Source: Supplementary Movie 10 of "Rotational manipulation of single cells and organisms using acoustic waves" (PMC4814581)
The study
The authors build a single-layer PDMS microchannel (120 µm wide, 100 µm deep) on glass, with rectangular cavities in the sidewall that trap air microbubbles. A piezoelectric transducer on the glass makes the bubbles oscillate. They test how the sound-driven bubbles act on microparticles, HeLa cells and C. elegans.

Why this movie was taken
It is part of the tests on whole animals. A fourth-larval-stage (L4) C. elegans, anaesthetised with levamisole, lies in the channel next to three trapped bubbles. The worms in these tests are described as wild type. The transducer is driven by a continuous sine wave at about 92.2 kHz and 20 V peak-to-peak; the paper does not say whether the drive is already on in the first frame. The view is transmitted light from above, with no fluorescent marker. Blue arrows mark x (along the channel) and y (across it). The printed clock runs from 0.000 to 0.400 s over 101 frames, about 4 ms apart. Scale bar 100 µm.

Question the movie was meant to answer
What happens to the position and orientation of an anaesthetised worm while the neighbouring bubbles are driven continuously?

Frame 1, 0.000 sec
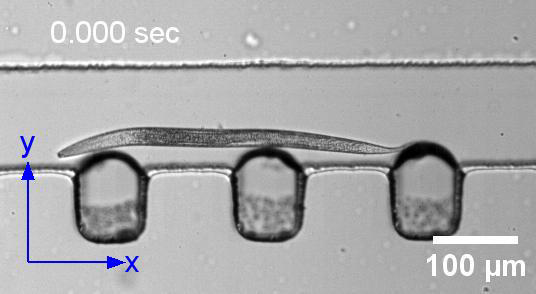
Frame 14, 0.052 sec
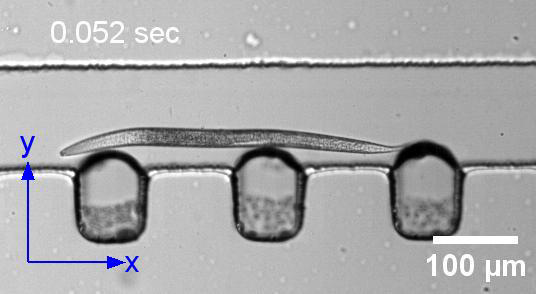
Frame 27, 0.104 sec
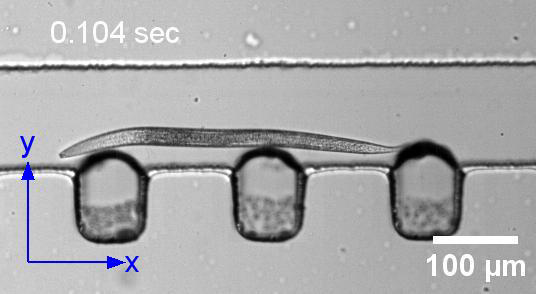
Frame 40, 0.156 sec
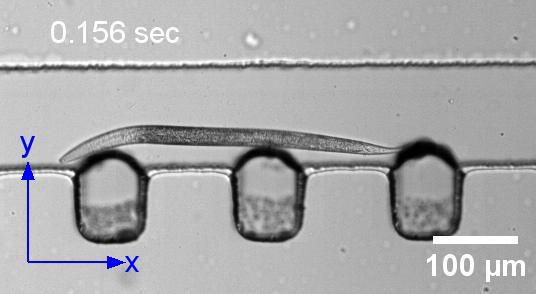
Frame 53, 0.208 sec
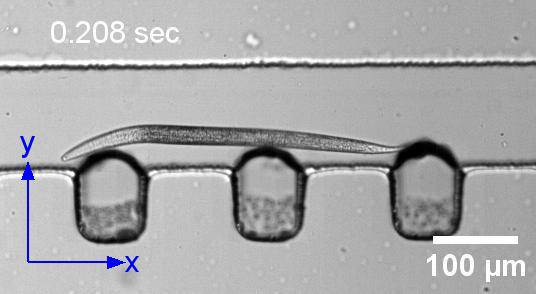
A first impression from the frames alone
The worm is held for about 0.3 s, then spins continuously, under a drive stated to be constant. Frames: the worm keeps one pose (head toward the wall) until about 0.300 s. From 0.308 s its front bend reverses about every 12-20 ms. Particles already move in the first frames, so the drive was probably already on. Two explanations compete: a fixed barrier (bubble contact, radiation force) finally overcome, or a change in the streaming itself. One clue favours a change. A rotor just past a fixed barrier should linger at its old locked angle on every turn. In the first few turns the head-toward pose lasts only one or two frames, and the head-away pose lasts as long or longer. Only the final turn lingers head-toward again. The frame counts are small, so this is a hint. If real, it means a switchable hold/spin state for an animal, with an unknown switch.

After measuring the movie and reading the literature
Worm spins, probably when the sound is retuned
One worm is held by sound-driven bubbles and then spun, but the clip appears to be the paper's own frequency-sweep demonstration filed under the wrong legend, so the unknown switch is most likely the experimenters changing the sound frequency.

An anaesthetised worm lies against three sound-driven bubbles for 0.3 s and then spins about its long axis. The first reader asked whether it slipped past a fixed barrier or whether the flow changed, under a drive said to be constant. What cannot be tested comes first: there is no drive log, flow speed could not be tracked, and this is one event in one worm.

The hold and the spin are real. The front bend starts to move at frames 75-76 and has reversed by 78; turns then take 20, 16, 12 and 24 ms. Debris circulates from the first few frames, so sound was already on. The first four head-toward visits last only 1-2 frames, the last at least 3, as the reader noted, on very few frames.

The hold is not still. With the 101 Hz shake averaged out, the worm changes in steps about every 36 ms, at frames 14, 22, 32, 40, 49, 58 and 67, and the next would fall at 76, when spinning begins. These steps recur at 5 of 5 averaging widths and are absent from 7 of 7 static regions. Bubble 3 changes at the first three; beyond that its worm-free flank shows the comb at only 1 of 5 widths. A declared sweep of an egg shows no such comb, and a rotating cell can give a regular beat of its own. The comb therefore suggests a stepped instrument but does not prove it.

Stronger evidence is in the files. In 5 of 5 other files opened, the content fits the legend one number earlier. The file labelled 8 shows the egg of Supplementary Figure 4, cited there as Video 7; that labelled 11 shows the Fig. 5b worm of Movie 10; that labelled 12 shows the pulses of Movie 11. This clip should therefore be Movie 9: frequency swept from 70 to 90 kHz, a worm that 'starts rotating while initially only being trapped', with debris showing the flow. Its 12-24 ms turns also disagree with the 60 ms of the Movie 10 legend. The text explains the event: the worm stays trapped until tuning the frequency develops out-of-plane vortices. Flow patterns that differ with frequency are shown in Supplementary Figure 1.

So the reader's leaning towards a changed flow is probably right, though the flow itself was not measured. The constant drive and unknown switch are probably wrong: the switch is most likely the authors' sweep. A related device without bubbles also switches between trapping and rotation by frequency (PMC6265899). What remains is small: a filing error, and slight rolls before release in one worm.

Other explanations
(1) Fixed barrier finally overcome at constant drive: about 5%. For: tail touches bubble 3; slow roll precedes release; the last turn lingers head-toward for at least 3 frames. Against: the first four head-toward visits last only 1-2 frames; bubble 3 also changes.
(2) Spontaneous change of bubble mode or size at constant frequency: about 3%. For: bubble 3's outline changes, and the comb there is weak after frame 31. Against: even spacing in the worm.
(3) Voltage stepped or ramped rather than frequency: about 3%. Pixels cannot separate them; legend and Methods name frequency.
(4) Vibration, compression or editing artefact: under 1%. 0 of 7 static regions show the comb.
(5) Muscle activity: under 1%. The worm is anaesthetised and rolls whole, and bubble 3 changes too.
Caution on the method: the same detector gives regular peaks beside a rotating HeLa cell at one drive (s5, intervals alternating about 10 and 5-6), so a regular beat is not by itself proof of a sweep. In the main clip the beat occurs while the worm is not rotating.

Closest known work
PMC4814581 (source, opened): same event and same explanation; it leaves out only the stepped progress. PMC6265899 (opened, passages): solid asymmetric sidewall structures, diatoms and pig oocytes; spin at 4.6 kHz, reversed at 4.2 kHz, trapping at 4 kHz, so frequency switches trapping and rotation; no bubbles, no worms. PMC13042385 and PMC8295982: abstracts only, not opened. Left as new: at most the small stepped rolls before release, in one worm.

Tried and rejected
Debris linking to compare flow before and after frame 77 failed (no track of 5 frames), so flow speed and the claimed change in flow were not measured. Head-tip tracker locked onto the wall and was dropped. Dark-area counts inside bubbles showed no step. Widths 3, 4, 6, 7 in the worm-free flank of bubble 3 did not give the full comb. Step detector on s9, s12, s5, s10: no 9-frame comb in any.

